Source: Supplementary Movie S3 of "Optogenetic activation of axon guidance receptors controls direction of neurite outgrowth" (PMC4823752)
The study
The authors fuse the axon guidance receptor DCC, or its C. elegans homolog UNC-40, to the plant photoreceptor CRY2, which clusters in blue light, and test local illumination of growth cones in chick neurons and living worms.

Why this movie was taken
It films an anvil-shaped growth cone of a VD motor neuron, presumed to lie at the lateral nerve cord (not labelled), in a living, levamisole-immobilised L2 worm. The worm is an unc-5(e53); unc-6(ev400) double mutant expressing PA-UNC-40::Venus and mCherry in GABAergic neurons. Red is mCherry, which shows neuron shape; Venus is not shown. Confocal, single panel. The printed clock runs from -10' to 60' (minutes), 71 frames, so about 1 min per frame. Blue circles mark the region given 488 nm pulses (2 s per min): the dorsal side from 0 to 30 min, then the anterior side from 30 to 60 min. The body axes are not labelled in the frames seen. Scale bar 3 µm.

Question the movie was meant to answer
Does the growth cone's shape or position change during local illumination, and does this depend on which side is lit?

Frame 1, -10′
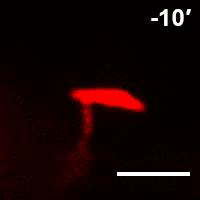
A VD motor neuron has sent a commissural axon up the body wall, and its growth cone has spread into an anvil, a broad bar set across the end of a thin shaft. In wild-type worms, VD axons leave the ventral cord and grow dorsally, away from ventral UNC-6/netrin, using UNC-5 with UNC-40/DCC; growth cones often flatten into anvils where they meet longitudinal barriers such as nerve cords or muscle. This double mutant lacks both the netrin cue and UNC-5, so normal polarising input is largely gone. Blue light should cluster CRY2-tagged UNC-40 without ligand, and clustered receptors probably recruit actin regulators locally. The experiment asks whether clustering on one side is enough to reshape or move the growth cone.

Before illumination, the cone spans about 3 µm, with most of its mCherry-filled cytoplasm in one long, tapering lobe and only a short lobe across the shaft. Its leading edge is nearly flat, with no clear protrusion ahead, as expected of a cone spreading along a barrier, possibly the presumed lateral cord. Thin filopodia could escape detection. The shaft probably arrives from the ventral side, which would put dorsal beyond the flat edge. One frame cannot show whether the cone is stalled or moving.

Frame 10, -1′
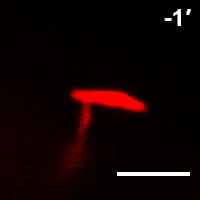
The growth cone is stalled, though not still. Over nine minutes without blue light, both lobes keep their unequal lengths and the leading edge stays flat with no finger emerging. The long lobe's tip nevertheless edges outward from −5′, reaches about 0.15 µm beyond its start at −3′, and is back by −2′ to −1′. Slight thinning of the bar is too small to count as retraction. The question left open at −10′ is answered: the cone makes no net advance. In other work on VD axons, cones held at a barrier resume dorsal growth by pushing a finger past it. Here, the barrier and the loss of netrin/UNC-5 guidance could both contribute to the stall, as could the immobilised preparation. The brief tip movement suggests actin still turns over against retrograde flow and adhesion, so later excursions of this size need no light.

The trailing axon's proximal part leans gradually toward the short-lobe side while its junction with the cone stays put. Slack in the axon or slight tissue or focal shift probably explains this better than steering. The cone thus provides a fairly quiet baseline, although nine minutes is shorter than either 30-minute light period.

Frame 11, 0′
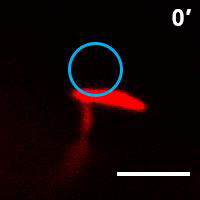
The growth cone has not yet responded as the first, dorsal light period begins. Both lobes and the leading edge keep their baseline shape, so any later protrusion can be timed from here. The target lies beyond the flat edge, opposite the shaft, confirming that this edge faces dorsally. The light zone, about 2 µm wide, covers only a strip of the edge near the shaft junction and leaves the long lobe's tip outside, so UNC-40 should be activated mainly there, although scattered light and receptor diffusion could blur that boundary.

In other cells, CRY2 clusters within seconds and disperses over several minutes, so one pulse per minute should keep receptors clustered. Recruiting actin regulators and building a protrusion probably takes longer, and this frame may even precede the first pulse's effect. The axon has swung slightly back while the cone stays put, favouring slack or tissue shift over steering.

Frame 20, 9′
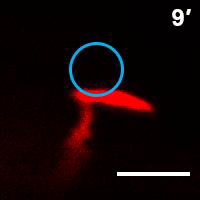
The growth cone has not pushed dorsally after nine minutes of dorsal light. The leading edge under the light zone stays flat, with no finger crossing it, so any UNC-40 clustered there has not yet produced a resolvable protrusion. Either downstream actin assembly needs longer, or the presumed barrier still holds the edge back.

The cone's one change lies outside the light zone: the long lobe becomes more pointed and its tip lengthens by about 0.3 µm, in a step at 6′ that is half lost at 7′ to 8′ and regained by 9′. The short lobe stays put, so the whole cone has not slid. This is probably modest actin-driven exploration along the barrier; activated receptors spreading through the cone could contribute, but the same tip made a smaller excursion in the dark. It is too small and unsteady to call a light response.

The axon bends toward the short-lobe side and brightens below its fixed junction. Slack or tissue movement bringing it into focus explains this better than cytoplasm flowing in.

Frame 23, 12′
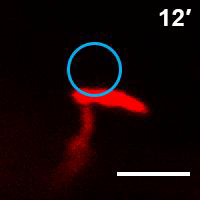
The growth cone still makes no dorsal protrusion after twelve minutes of dorsal light, and its long lobe has given back most of its earlier gain. The lobe tip retracts by about 0.2 µm, mainly after 10′, and becomes blunter while the short lobe holds its place, so the lobe itself shortens. This reversal under continued pulses weakens the idea that the earlier extension was a light response and favours spontaneous exploration along the barrier. Actin assembly at the tip has probably fallen briefly behind retrograde flow, or adhesion there has loosened.

The long lobe's ventral margin also changes from nearly straight to slightly wavy, with a notch beside the shaft and a shallow bulge farther out. Cytoplasm displaced from the shortening tip could fill this bulge, though a small tilt or focal shift could also contribute. The lit dorsal edge stays flat, so any UNC-40 clustering there has not yet overcome the stall.

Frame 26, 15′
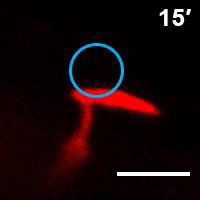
The growth cone is again extending along the presumed barrier rather than across it. The long lobe regains its lost length and goes beyond its earlier maximum, lengthening by about 0.45 µm. Nearly all of this comes by 14′, after which the tip holds. The short lobe's end and the shaft junction stay put, so this is outgrowth of one lobe, not sliding of the cone. The tip sharpens, showing a faint, narrow extension at 14′ that is brighter at 15′. A thin actin-driven protrusion probably leads and cytoplasm follows, which would also fit the smoother ventral margin.

The retraction seen at 12′ was therefore only a pause. Lobe movement is now larger than in the dark baseline, so a cone-wide effect of light-activated UNC-40 is more plausible than I suggested then, although spontaneous exploration remains possible. Growth still occurs outside the lit zone, and the dorsal edge inside it stays flat, giving no sign of local steering.

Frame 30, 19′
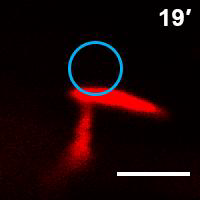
The growth cone keeps growing along the presumed barrier, again led by a thin protrusion. The long lobe's tip is blunt at 16′. From 17′ a faint, narrow extension grows from it, mostly at 18′ to 19′, reaching 0.3 to 0.4 µm beyond the 15′ tip by 19′, while the mCherry-filled body behind advances much less. This supports the idea that an actin-based protrusion leads and cytoplasm fills it later, although the extension's dimness could partly reflect its lying out of focus.

The short lobe's end shifts outward by only about 0.1 µm, too little to call growth. The dorsal edge near the shaft lies less than 0.1 µm farther dorsally than at 15′, within its minute-to-minute variation, and no finger enters the light zone.

Net growth since 12′ now favours sustained elongation over back-and-forth exploration, but it remains outside the lit zone. UNC-40 activity spreading through the cone could promote it; spontaneous growth could too. The axon brightens and looks thicker below its junction, probably from a further change in focus.

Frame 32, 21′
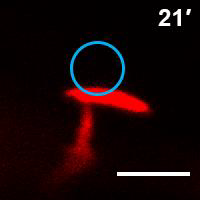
The growth cone has reversed its growth along the presumed barrier. By 20′ the long lobe has lost its thin leading protrusion, and by 21′ its filled body has also shortened and become blunt. The tip has moved back about 0.6 µm while the shaft junction stays put. The protrusion could have left focus, but the shorter body behind it points to real withdrawal, probably because retrograde flow outpaced actin assembly or tip adhesion failed before cytoplasm could consolidate the advance. My 19′ preference for sustained elongation over back-and-forth exploration was therefore premature.

Between 20′ and 21′, the short lobe tapers and extends about 0.2 µm the opposite way, opposing changes that hint at cytoplasm or protrusive activity shifting between lobes. A single frame of extension needs confirmation. The dorsal edge keeps its place relative to the light zone, with no finger entering it. Illumination continued throughout the retraction, so clustered UNC-40 may promote motility across the cone, but dorsal steering is still not evident.

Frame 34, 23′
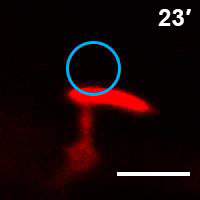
The growth cone keeps exploring along the presumed barrier, and its light-facing dorsal edge stays flat after 23 minutes. The short lobe holds most of its new extension: its end becomes rounder and thicker and withdraws by no more than about 0.1 µm, still ending about 0.15 µm beyond its 20′ position. Cytoplasm probably filled the thin tip as it settled back. The 21′ extension is therefore more than a one-frame event, although it has stopped growing.

The long lobe stops retracting. Its filled body is slightly shorter at 22′, then recovers to about its 21′ length by 23′ with a faint new taper ahead, perhaps another thin actin-based protrusion starting. The short lobe's gain thus no longer has a matching loss opposite, which weakens the idea of cytoplasm simply shifting between lobes.

The light zone is placed about 0.15 µm nearer the short lobe's end by 23′, lighting more of its base, but the lobe does not lengthen in reply. The axon dims and straightens below the cone, most likely from focus or slack.

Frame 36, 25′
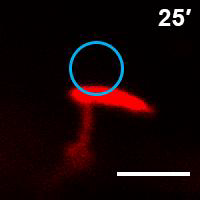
The growth cone is still exploring along the presumed barrier without crossing it. The short lobe gives up its extension by 24′, withdrawing about 0.15 µm, and regains roughly half of that by 25′; its outward step therefore lasted about three minutes. The long lobe loses its faint taper and is blunt at 24′, then rebuilds a narrow, pointed tip by 25′ that is brighter than the taper at 23′, though it reaches no farther. Actin at both tips probably collapsed and reassembled within a minute or two, with no net gain in length.

The dorsal margin becomes slightly more domed inside the light zone from 24′, rising by less than 0.1 µm. The unlit dorsal margin of the long lobe stays nearly level and the ventral edge does not rise with it, so the bar thickens locally rather than shifting. Clustered UNC-40 could be starting to push this edge outward, or cytoplasm could be gathering above the shaft, but focus could also affect so small a change, and no finger emerges. It counts as a dorsal response only if it grows. The axon leans toward the short-lobe side again, consistent with slack.

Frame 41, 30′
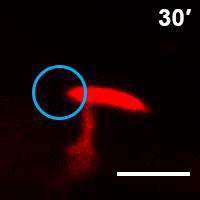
The growth cone ends the dorsal light period without turning or sending a finger dorsally. The slight doming seen at 25′ remains but does not grow: the margin above the shaft ends about 0.1 µm beyond its pre-light level, and no finger crosses it by 29′. It therefore fails my test for a dorsal response, though local thickening of the lit strip is real enough to note. Either clustered UNC-40 cannot overcome the presumed barrier within 30 minutes, or its activity is too weak or not confined to that edge; with Venus not shown, clustering itself is unconfirmed.

The long lobe holds its length until 27′, then its thin tip withdraws by about 0.2 µm by 29′ and stays there, another modest retraction in its exploration along the barrier.

At 30′ the light moves to the short lobe, identifying that side as anterior and the long lobe as posterior. The short lobe has sharpened since 25′ but gained less than 0.1 µm. Because the sharpening began before the switch, it cannot be credited to anterior light; only later, sustained extension could be.

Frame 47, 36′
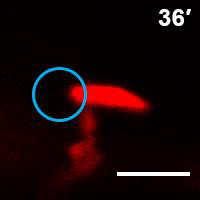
The growth cone briefly extends toward the anterior light, then withdraws while the pulses continue. Its lit anterior lobe sharpens from 31′ and pushes out a thin, faint tip, gaining about 0.25 µm by 33′. By 34′ that gain is lost, and by 36′ the lobe is blunt, thick and about 0.1 µm shorter than at 30′. Actin assembly probably drove the thin tip outward until adhesion failed or retrograde flow prevailed, letting cytoplasm settle back into the lobe. The dorsal margin also rises by about 0.1 µm, now including the unlit posterior lobe, while the ventral margin near the shaft holds, so cytoplasm from the shortened tips probably thickens the bar.

The extension is what a local UNC-40 response would look like, but it continues sharpening that began before the switch and fails my requirement that it be sustained. The unlit posterior lobe also remains active: its thin tip reappears at 34′, retracts by about 0.4 µm at 35′ and partly recovers at 36′. Both sides therefore still explore without steering.

Two swellings separated by a narrow neck become clearer in the axon. Focus or tissue movement could produce this, although cytoplasm redistributing along the shaft is possible.

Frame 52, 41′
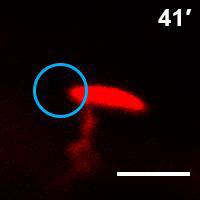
The growth cone keeps exploring at both ends without growing toward the anterior light. After eleven minutes of pulses there, the lit lobe is blunt at 37′, sharpens into a faint point at 38′ that gains about 0.15 µm, and is rounded again by 40′. It tapers slightly at 41′, so its net gain since 36′ is less than 0.1 µm. This second attempt is smaller than the one at 33′, which argues against a response that builds as clustered UNC-40 accumulates.

The unlit posterior lobe moves more: a thin tip extends about 0.3 µm at 40′, and most of it is gone by 41′. Actin probably polymerises at both ends in brief bursts that fail before cytoplasm or adhesion can stabilise them. UNC-40 activity spreading through the cone could fuel this, but spontaneous dynamics would look the same.

The axon's narrow neck has filled in and its swellings have dimmed, favouring changing focus over cytoplasm moving along the shaft.

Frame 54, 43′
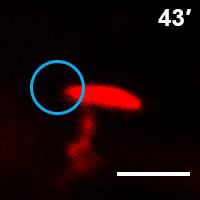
The growth cone lengthens its lit anterior lobe slightly as the posterior lobe shortens. The anterior lobe narrows by 42′ without gaining much length, then extends 0.15 to 0.2 µm by 43′ with a faint taper ahead. The unlit posterior lobe thins near its tip at 42′, then withdraws about 0.15 µm and becomes blunt and full by 43′. The shaft junction and the axon just below it stay in place, so tissue drift explains the exchange poorly. Cytoplasm probably moved between lobes, or the cone slid slightly over its shaft.

This is the pattern anterior UNC-40 activation would predict: actin-driven protrusion on the lit side and withdrawal opposite. But the gain is no larger than that at 33′, which was lost within a minute, and it arises in one frame. It remains a candidate response only if the lobe holds or builds on this gain.

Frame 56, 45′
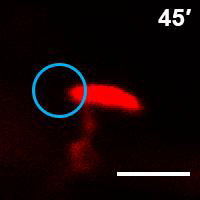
The growth cone does not hold its candidate response to anterior light. The lit lobe retreats by about 0.1 µm by 44′ and about 0.15 µm by 45′, losing its whole 43′ gain, and its tip becomes rounder. The axon just below the cone hardly moves during either the gain or the loss, so this was probably a short burst of actin-driven protrusion that failed, not tissue drift.

The unlit posterior lobe does not recover in exchange. It stays blunt at 44′, and at 45′ it narrows toward its end with a faint point ahead, while the filled body behind withdraws slightly further. With both lobes drawn in, the cone is about 0.2 µm shorter than at 42′. This argues against a simple transfer of cytoplasm from the posterior to the anterior lobe: the posterior withdrawal persists after the anterior gain is gone. Some cytoplasm may have moved into the thicker middle of the bar. After 15 minutes of anterior pulses, the cone still shows no sustained bias toward the light. The axon dims along its length, consistent with changing focus.

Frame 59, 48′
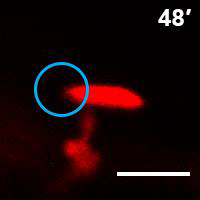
The growth cone extends gradually toward the anterior light again, and only slightly. The lit lobe narrows and sharpens over three minutes, gaining about 0.15 µm with a faint point at its tip. The shaft junction shifts by much less, so this is change in the lobe itself. Actin is probably pushing out a thin tip, as anterior UNC-40 activation would predict, but the earlier extensions also began this way and were lost, so persistence remains the test.

The unlit posterior lobe first withdraws further. Its faint point disappears by 46′, when its filled body is at its shortest so far. By 48′ its end is blunt and fuller, and the body has advanced about 0.15 µm from that minimum, reaching about as far as at 45′. Cytoplasm probably settled where another thin protrusion failed. Both lobes therefore grow together between 46′ and 48′, so the cone shows no clear anterior bias at the posterior lobe's expense.

The axon's swellings steadily brighten. Their return after dimming suggests persistent varicosities moving through focus, although cytoplasm could also be accumulating there.

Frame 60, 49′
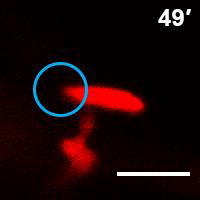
The growth cone holds its latest extension toward the anterior light for another minute, but adds little to it. The lit lobe's tip advances by less than 0.1 µm with a blunter, diffuse end, while the shaft junction stays put. Actin at the tip is probably keeping pace with retrograde flow. Unlike the gain at 33′, this one has not collapsed within a minute, but it remains too small to establish steering by UNC-40.

The unlit posterior lobe keeps its reach and lengthens very slightly, so the cone has not simply slid anteriorly. Its outer half dips about 0.15 µm ventrally, undoing much of a dorsal tilt seen at 48′. The axon's swellings move about 0.1 µm anteriorly together and brighten further. Slight tissue tilt or a focal change probably explains these shifts better than cytoplasm flowing along the axon.

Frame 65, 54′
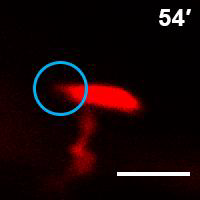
The growth cone makes its strongest move yet toward the anterior light, after losing its earlier extension. The lit lobe's tip edges a little farther at 50′, then blunts and withdraws about 0.2 µm from its 49′ position by 52′, so the 49′ gain fails the persistence test. It returns to its 49′ reach at 53′, and at 54′ the lobe sends out a thin, faint tip about 0.3 µm beyond that. The mCherry-filled cytoplasm behind has not advanced, so this is probably a fresh actin-based protrusion not yet consolidated.

The unlit posterior lobe lengthens by about 0.1 µm at 50′ to 51′, then withdraws by about 0.25 µm, mostly in the final minute, and becomes blunter and thicker. The axon near the cone moves too little to account for both tip movements. Anterior UNC-40 activity could favour protrusion on the lit side and draw resources from the other, but spontaneous exploration could also produce one brief tip. Persistence and cytoplasmic filling would be stronger evidence.

The axon's swellings dim and shrink, consistent with leaving focus.

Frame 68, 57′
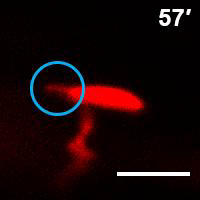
The growth cone keeps its thin protrusion into the anterior light for three minutes and extends it, so it outlasts the earlier brief tips. The lit lobe's extension sharpens and gains about 0.25 µm by 55′, dims and slips back by 0.15 to 0.2 µm at 56′, then emerges as a distinct finger by 57′, 0.4 to 0.5 µm beyond its 54′ end. The shaft junction does not move anteriorly with it between 56′ and 57′, so tissue shift explains little of this growth.

Actin is probably still elongating the finger in bursts, as anterior UNC-40 activation would predict. But the mCherry-filled body behind it barely advances, so cytoplasm has not consolidated the extension.

The unlit posterior lobe regrows about 0.2 µm by 56′ and keeps most of this at 57′. This weakens my 54′ suggestion that resources were drawn away from it: anterior protrusion now persists without lasting posterior withdrawal, and spontaneous exploration remains possible.

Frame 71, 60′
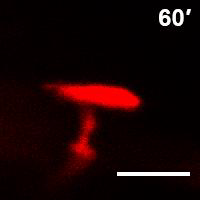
The growth cone ends the anterior light period with its cytoplasm following the lit protrusion. The thin finger stops lengthening: it brightens at 58′, and at 60′ its tip reaches about as far as at 57′. The mCherry-filled body behind it advances 0.2 to 0.25 µm, mostly in the final minute. Actin and adhesion in the finger probably lasted long enough for cytoplasm to enter its base, the consolidation missing at 57′, though a focal change could exaggerate filling seen in one frame.

The posterior lobe shortens by about 0.15 µm, mostly by 58′, while the axon leans slightly posteriorly, so whole-cone drift explains the filling poorly.

Thirty minutes of dorsal light produced no dorsal finger, whereas anterior light ends with one lasting about six minutes. This fits UNC-40 promoting growth where the barrier permits it, but its onset was late and both lobes were exploring. In wild-type VD cones, filopodia reach about 1 µm and last about 5 minutes on average, and in unc-5 mutants they are longer, more persistent and less dorsally directed (PMC4302909). This finger is within that range, so spontaneous growth remains a strong alternative.

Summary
A VD growth cone normally turns guidance input into local actin assembly, adhesion and cytoplasmic advance. Here netrin and UNC-5 are missing, and blue light is meant to cluster UNC-40 without ligand. Before light (−10′ to −1′), the cone was stalled as an anvil with a flat dorsal edge, probably against the presumed lateral cord, though its posterior tip made one brief excursion of about 0.15 µm. During dorsal light (0′–30′), it sent no resolvable finger across that edge; the lit margin only domed by about 0.1 µm from 24′. Its unlit posterior lobe instead extended and withdrew along the presumed barrier, with a thin tip reaching farthest at 19′ before collapsing by 21′. During anterior light (30′–60′), the lit lobe first made small extensions, at 33′, 38′, 43′ and 48′–50′, that were lost, and at 45′–46′ both lobes were drawn in. A thin finger formed at 54′, lengthened unevenly by 57′, and was followed by mCherry-filled cytoplasm at 60′. The anterior tip ended about 0.9 µm beyond its 30′ position, the filled body about 0.3 µm beyond, and the posterior lobe ended shorter. The bar above the shaft thickened from about 0.6 to 0.8 µm over the movie. The cone thus reshaped without clearly moving as a whole, as the shaft junction stayed nearly in place.

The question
The movie answers partly. The cone's shape changed during illumination, but its dorsal position hardly did. Dorsal light produced no dorsal finger (0′ to 30′), whereas anterior light ended with a protrusion on the lit side (54′ to 60′, compared with 30′ and 45′). This fits UNC-40 promoting growth where the barrier permits it, but dependence on the lit side is not shown: this is one cone, the sides were lit in a fixed order, the finger appeared 24 minutes after the switch, and unlit lobes also moved. Its length and duration are ordinary for VD filopodia, and cones lacking UNC-5 are already more protrusive and less dorsally directed (PMC4302909). In the paper's companion movie, a rounder VD cone lit on one side shifted its mass toward the light from about 10′ and kept it there, a steadier change than any seen here. Clustering was not shown, and a delayed effect of cumulative light or spontaneous growth remains possible. Reversed order, posterior light and light-insensitive CRY2 controls are needed.

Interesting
First, the lasting finger runs along the line of the dorsal edge (57′–60′), although the anterior lobe's tip lay more ventrally at −10′. The barrier may act as a track as well as an obstacle, but the finger also lies near the middle of the light zone at 57′, so light could have set its place. Confidence is moderate for the alignment and low for the cause; labelling the lateral cord and muscle, ablating the cord, or moving the light off that line would test it.

Second, thin tips led and either collapsed within minutes (posterior, 19′–21′) or persisted and filled (anterior, 54′–60′). Persistence of actin or adhesion may decide which protrusion is consolidated. Confidence is moderate for the persistence and low for the filling, which rests mainly on 60′. Imaging F-actin and microtubules together, with longer filming, would test it.

Third, axon swellings dimmed and returned at similar places below the cone (36′, 45′, 48′, 60′). They may be stable varicosities or stores of cytoplasm, but focus changes could explain them. Confidence is low; volumetric imaging with membrane and organelle markers would distinguish these.

